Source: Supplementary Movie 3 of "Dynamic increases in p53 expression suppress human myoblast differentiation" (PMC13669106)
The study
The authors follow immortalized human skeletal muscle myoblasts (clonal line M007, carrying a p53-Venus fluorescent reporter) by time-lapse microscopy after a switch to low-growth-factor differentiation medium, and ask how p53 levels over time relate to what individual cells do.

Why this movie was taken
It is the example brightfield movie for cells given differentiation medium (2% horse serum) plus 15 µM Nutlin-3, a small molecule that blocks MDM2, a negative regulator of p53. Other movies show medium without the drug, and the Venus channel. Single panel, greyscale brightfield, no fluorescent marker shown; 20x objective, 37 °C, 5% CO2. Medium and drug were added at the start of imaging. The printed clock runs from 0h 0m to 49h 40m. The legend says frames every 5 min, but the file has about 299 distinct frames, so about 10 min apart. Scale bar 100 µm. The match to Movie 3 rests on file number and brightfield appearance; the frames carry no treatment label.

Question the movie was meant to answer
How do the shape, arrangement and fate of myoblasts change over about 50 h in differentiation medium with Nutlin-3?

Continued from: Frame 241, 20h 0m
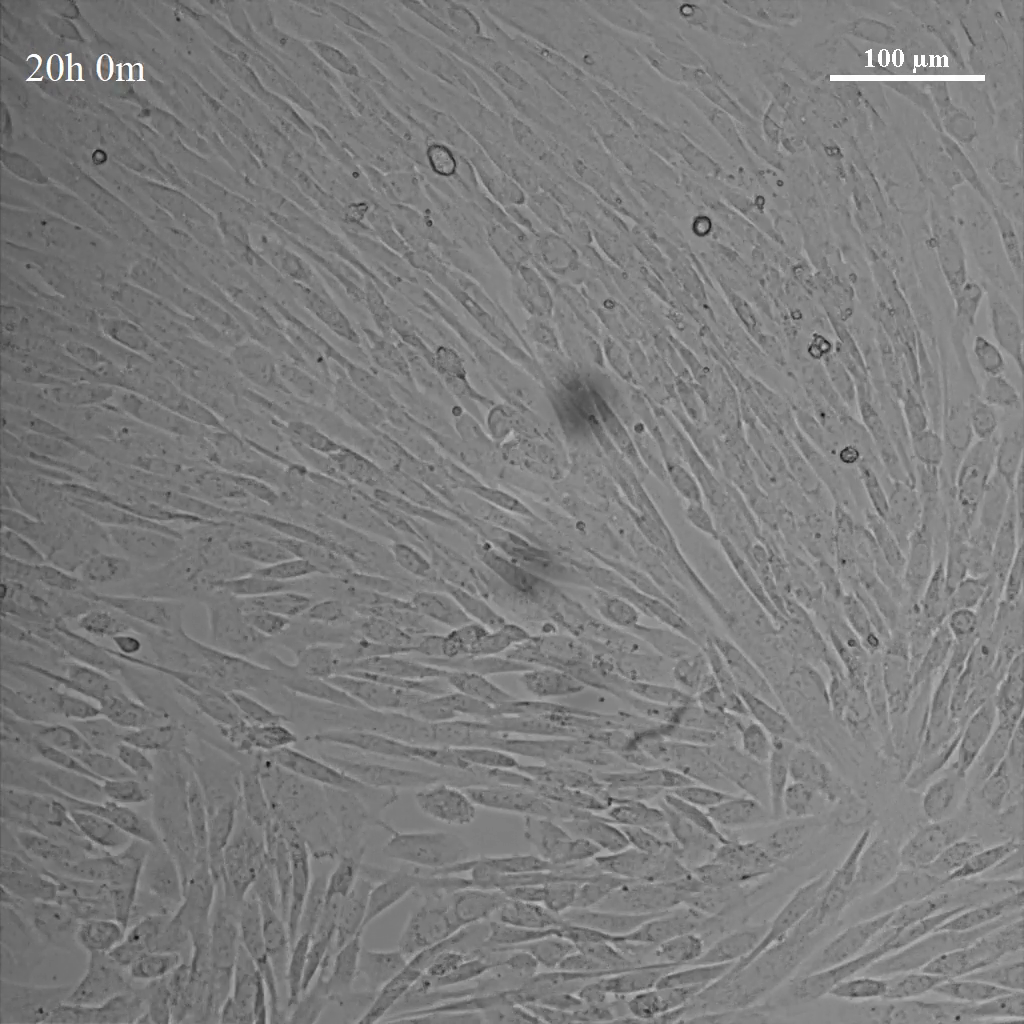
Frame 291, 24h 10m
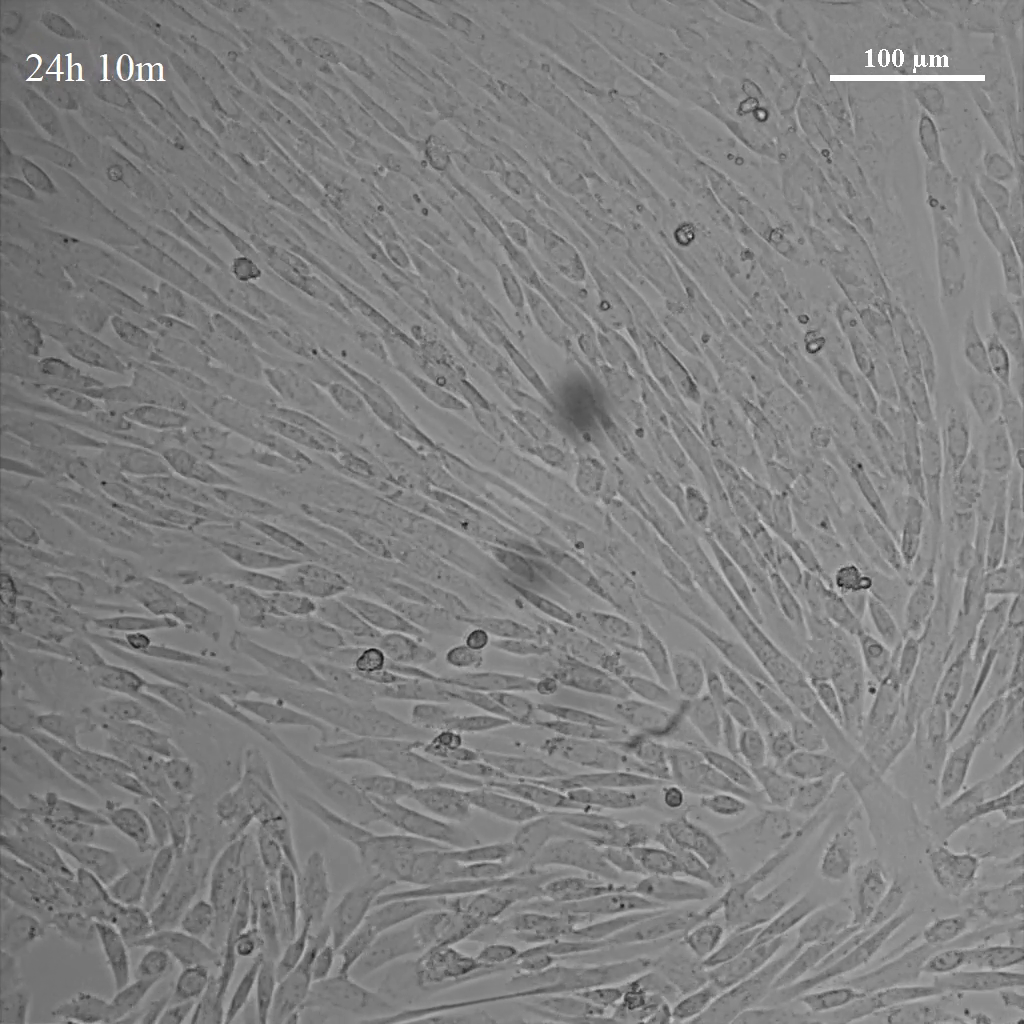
The myoblasts are losing more cells while the survivors keep pulling into foci. Below and left of centre, a round refractile body present by 22h 5m stays round for two hours without dividing, too long for a normal mitosis, so death is likelier. Others appear nearby, near the hub and at the upper left by 24h 10m, some lobed or granular. The dark left-hand body persists, supporting death, whereas one at the left edge drifts away within about an hour. p53-driven PUMA and BAX could explain this rise, but so could growth-factor loss, and drift inflates the count.

In the lower left, slender cells converge beneath a pointed apex from about 21h 25m, forming a second focus. Smooth lanes widen around the lower-right hub and up the right side, while neighbours fill the lower-field gap. Contractile tension plus migration probably suffices. I see no convincing division, consistent with arrest though sampling is sparse, and no clear fusion: alignment has not yet become recognisable myotubes.

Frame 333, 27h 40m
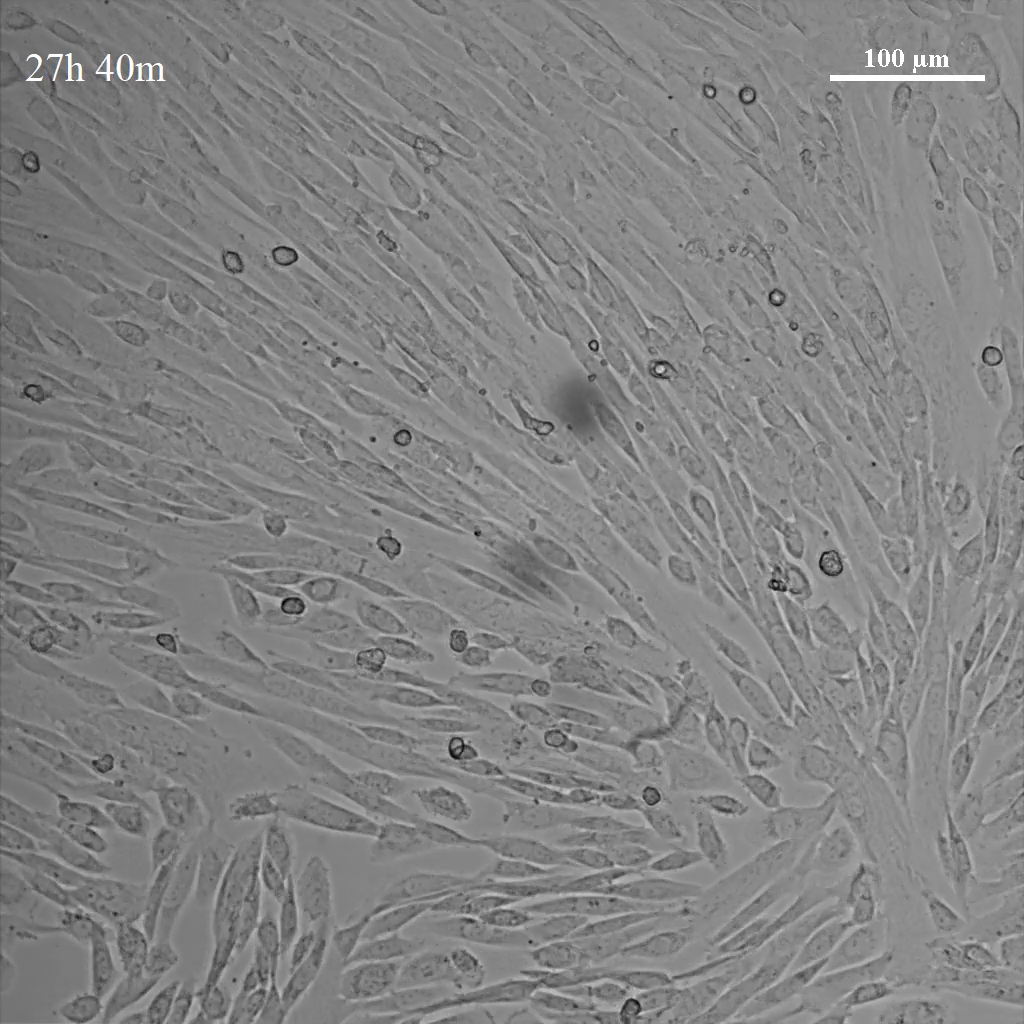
The myoblasts are dying faster than before. Rounded, refractile bodies roughly double, to about two dozen, and two appear in the left-centre sheet only between 27h 5m and 27h 40m. Drift adds some of these, but several stay close to one place. The budded body right of centre, above the hub, smooths into a sphere by 25h 20m and stays round to 27h 40m without dividing, and the one below and left of centre has now lasted over five hours. Such long rounding fits death or detachment better than mitosis. This timing suits p53-driven apoptosis, but serum loss remains an alternative, and brightfield cannot separate them.

Some attached cells in the lower field acquire scalloped edges, perhaps the retraction or blebbing that precedes rounding. Survivors narrow and bare lanes open between them. In the lower left, the pointed apex breaks up and a gap separates its slender cells from those above, so that focus was unstable. I see no convincing division.

The first hints of fusion appear. The lower-right hub was a smooth, apparently nucleus-free sheet at 24h, but by 27h 40m round nuclei lie one behind another where it narrows into its upper-left band. A second smooth band, left of centre, already carries a short row of nuclei. Overlapping single cells could still look like this.

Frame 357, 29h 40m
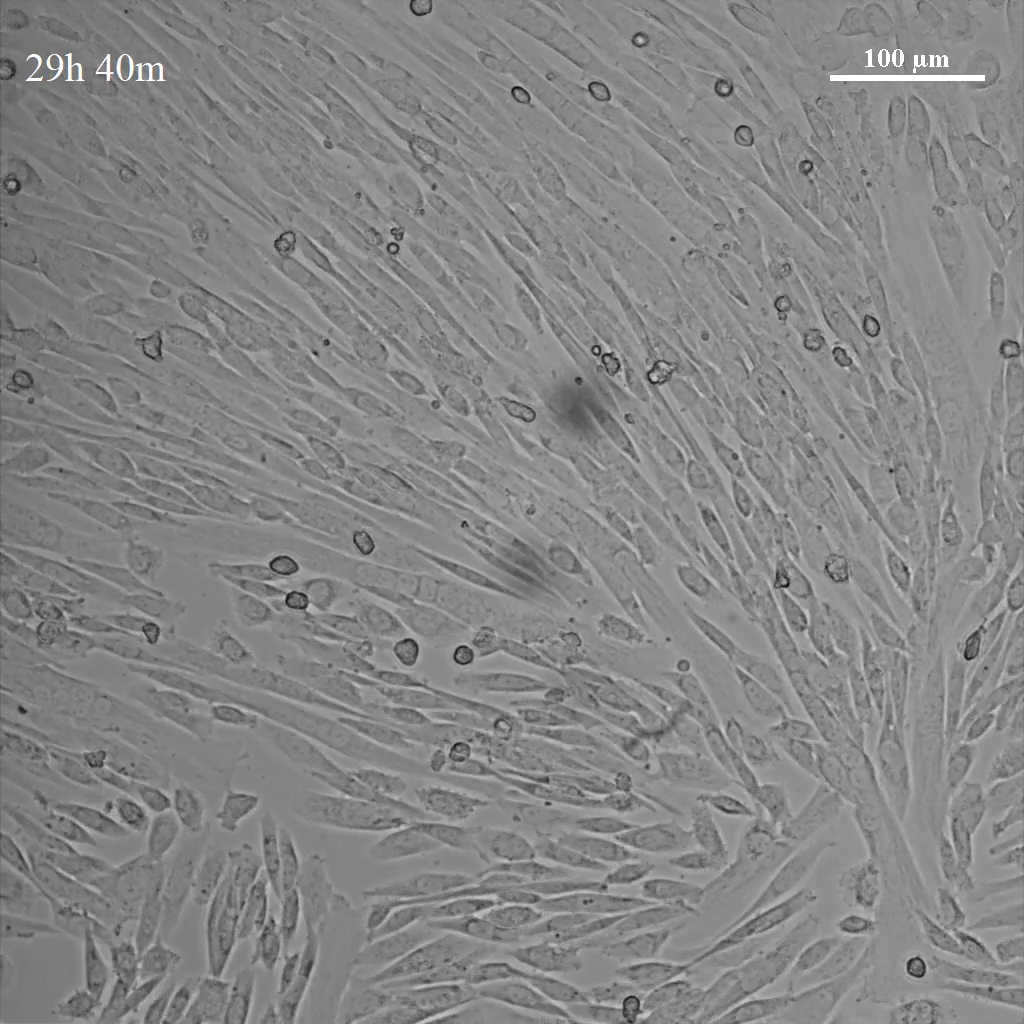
Some of the myoblasts are probably fusing while others die within the sheet. Left of centre, above the paired round bodies, the broad, smooth band now shows its row of nuclei clearly, closely spaced and partly pressed together. A second nuclear cluster lies in smooth cytoplasm near the left edge. These are plausible young myotubes, although tightly packed mononucleated cells could look similar and no membrane merger is visible. I should therefore revise my reading of the smooth lanes as simply bare: some may be thin, shared cytoplasm.

Death is now better supported than by counting loose bodies. Beside that band, one cell blebs at 28h 40m and is a compact sphere by 29h. Just below it, an attached oval cell blebs by 29h 20m and is rounded by 29h 40m; neither divides. This rapid sequence fits apoptotic actomyosin contraction, possibly p53-driven, with serum loss still an alternative. Refractile bodies exceed thirty, while the hub persists. Nutlin-3 may thus permit fusion in survivors.

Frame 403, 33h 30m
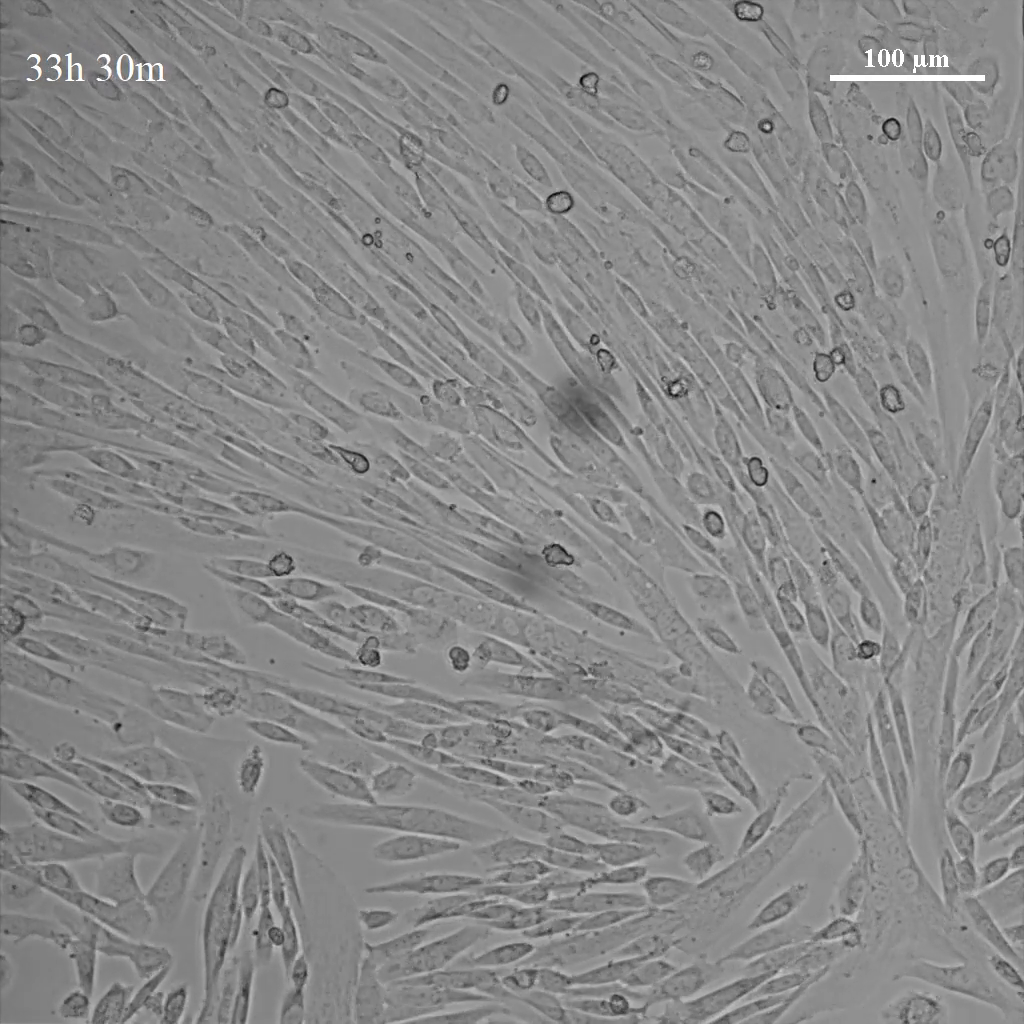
Fusion now looks more likely, because nuclei are travelling within what looks like shared cytoplasm. In the smooth band that feeds the lower-right hub, a file of round nuclei moves downward, the leading ones by roughly 60 µm between 31h 10m and 33h 15m, into a hub that held no visible nuclei before. The band keeps its outline meanwhile, which fits nuclei moving inside a myotube better than separate cells crawling past each other. The smooth band left of centre still carries rows of nuclei after nearly four hours, and similar cytoplasm with spaced nuclei extends along the hub's lower-left arm. I therefore now read the hub as probably the broad end of young myotubes, rather than only a tension focus, though no membrane merger is resolved.

Death continues around them. Left of centre, a blebbing cluster appears between 31h 35m and 32h 15m and becomes a smooth teardrop with a tail by 32h 50m, unchanged at 33h 30m. This fits a dying cell held by a retraction fibre. One of the older paired bodies beside the band becomes crenated, as dead cells do when they break down. Refractile bodies are no more numerous than before, so the population may be plateauing, with detachment and drift offsetting new deaths. I see no convincing division, consistent with arrest but not proof of it.

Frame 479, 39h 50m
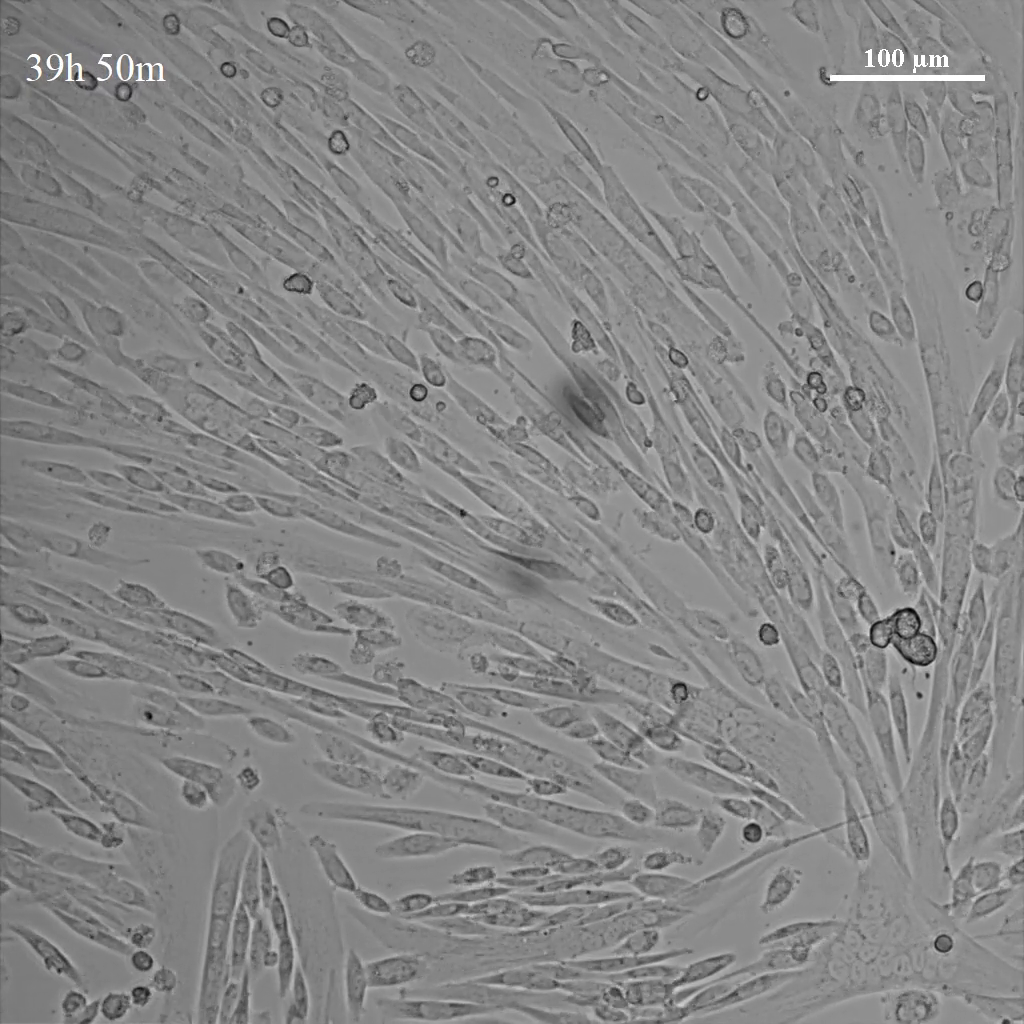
Fusion is now the better reading, because nuclei are gathering in shared cytoplasm while unfused neighbours die or narrow. At the lower-right hub, about a dozen round nuclei are already packed together by 34h 55m, with no visible borders between them, and the cluster is larger by 38h 45m. A second cluster appears just above and left of it by about 38h 45m, and nuclei also line up along the band rising from the hub. This fits myotubes whose nuclei are being drawn together, as microtubule motors do in other muscle cultures. Nutlin-3 therefore does not seem to block fusion completely.

The hub's lower-left arm, which I read as extending myotube cytoplasm, is partly drawn into a thin, straight cord by 36h 40m, so it is probably under tension and losing adhesion.

Rounded bodies gather at the lower left, and a bilobed one right of centre lasts four hours without dividing, consistent with continuing death. The large clump above the hub, later a trio, arrives within about 15 minutes, at about 38h 10m, while attached cells there persist, so it probably drifted in. I see no convincing division.

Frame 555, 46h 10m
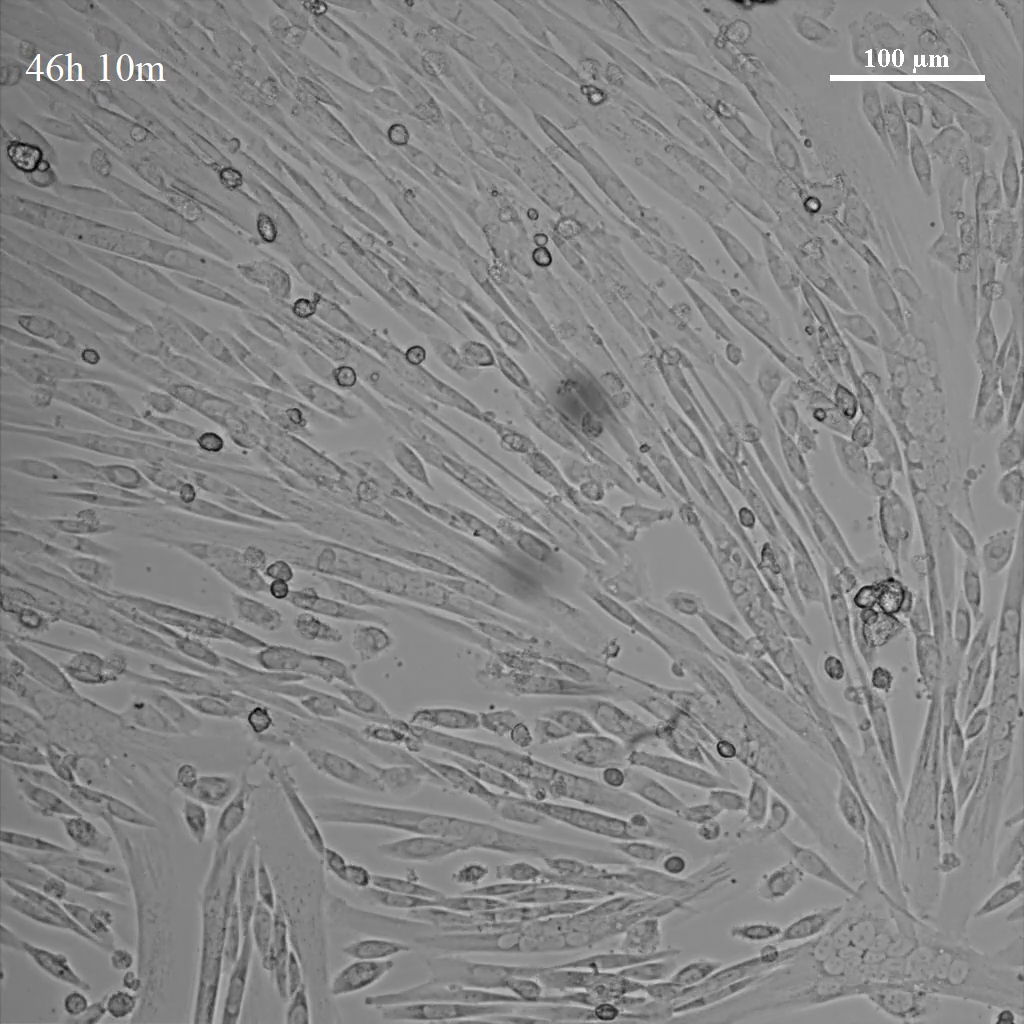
Fusion is now strongly supported, because the hub has the appearance of a large syncytium: some twenty or more round nuclei pack together in one smooth cytoplasm with no borders visible between them. Sharper focus may help reveal them, but similar nuclei also crowd the band rising up the right side and line up in a smooth tube in the lower field. Microtubule motors probably gather them, and Nutlin-3 evidently has not prevented myotube formation here.

The tissue is also pulling itself apart. The hub's taut cord, still straight at 41h 20m, is gone five minutes later, as expected if it snapped or detached under tension. A gap opens left of centre by about 44h, and right of centre another clears sharply after 45h 5m, leaving a ragged, retracted cell at its edge. Contraction, with too few cells left to refill the space, probably explains both.

Above the hub, the lowest body of the trio loses its refractile outline after 45h 5m, consistent with late lysis. I see no convincing division.

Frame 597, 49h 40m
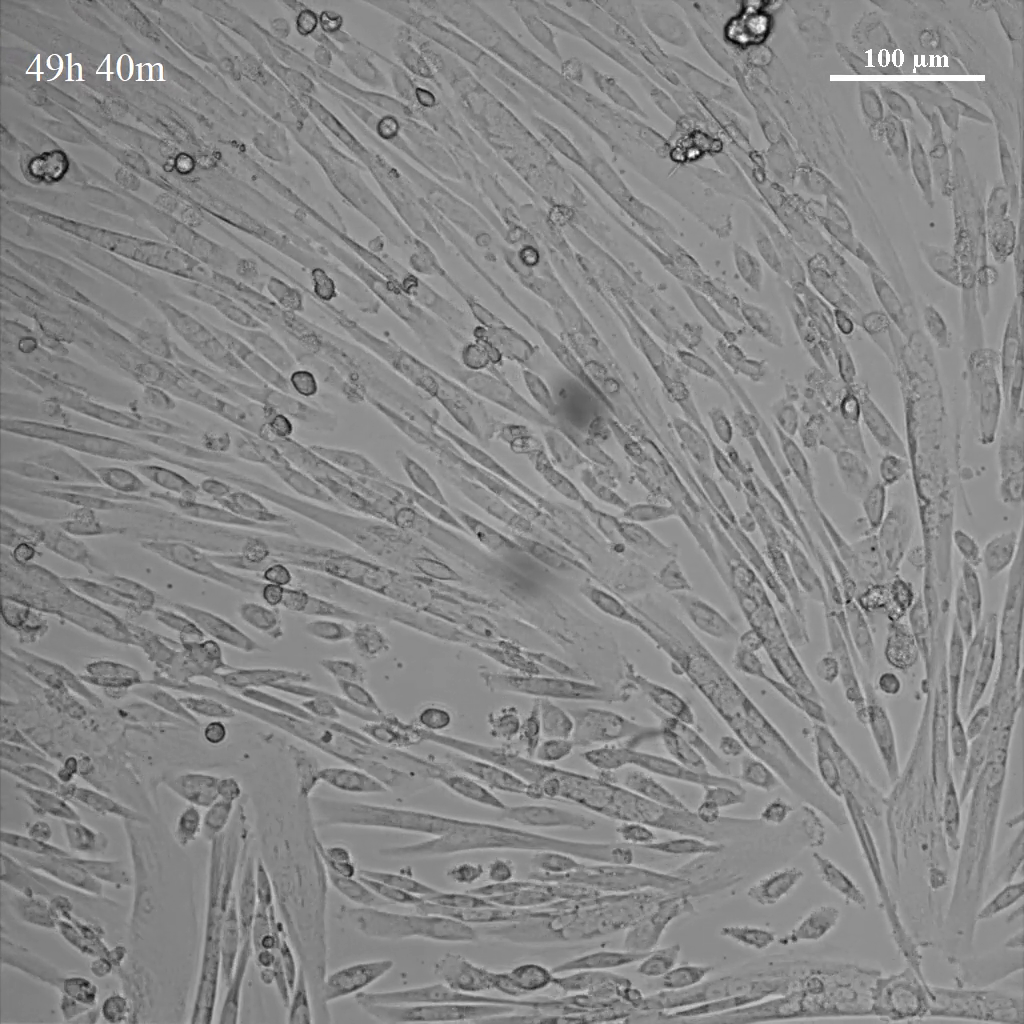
The largest syncytium has lost its hold on the surrounding tissue. Between 46h 10m and 46h 25m the broad, nucleus-packed hub collapses into a narrow, taut tube along the lower edge, and it never respreads. A change this abrupt, after hours of slow nuclear gathering, fits adhesion failing under actomyosin tension; a thin, straight thread left stretched to the tissue above supports tension. The right-hand stream now ends in a pointed sheet joined to the tube only by a thin strand, and another multinucleated tube, with nuclei in a row, ends in a frayed edge short of it. Cells beside the former hub lie isolated, with scalloped outlines.

Near the centre, an attached cell becomes ragged from about 47h 55m and leaves blebbing, rounded bodies by 49h 40m, consistent with apoptosis; large clumps arriving at the upper right probably drifted in. The ragged cell beside the central gap apparently respreads into a spindle, so that retraction was reversible.

Over 50 hours, scattered death and probable arrest accompany fusion. In the study's drug-free example, broad, smooth myotube-like cytoplasm covers most of the field at this time, whereas here narrower tubes lie among many unfused spindle cells. Nutlin-3 may therefore limit fusion, but one field each, seeded differently, cannot settle it.

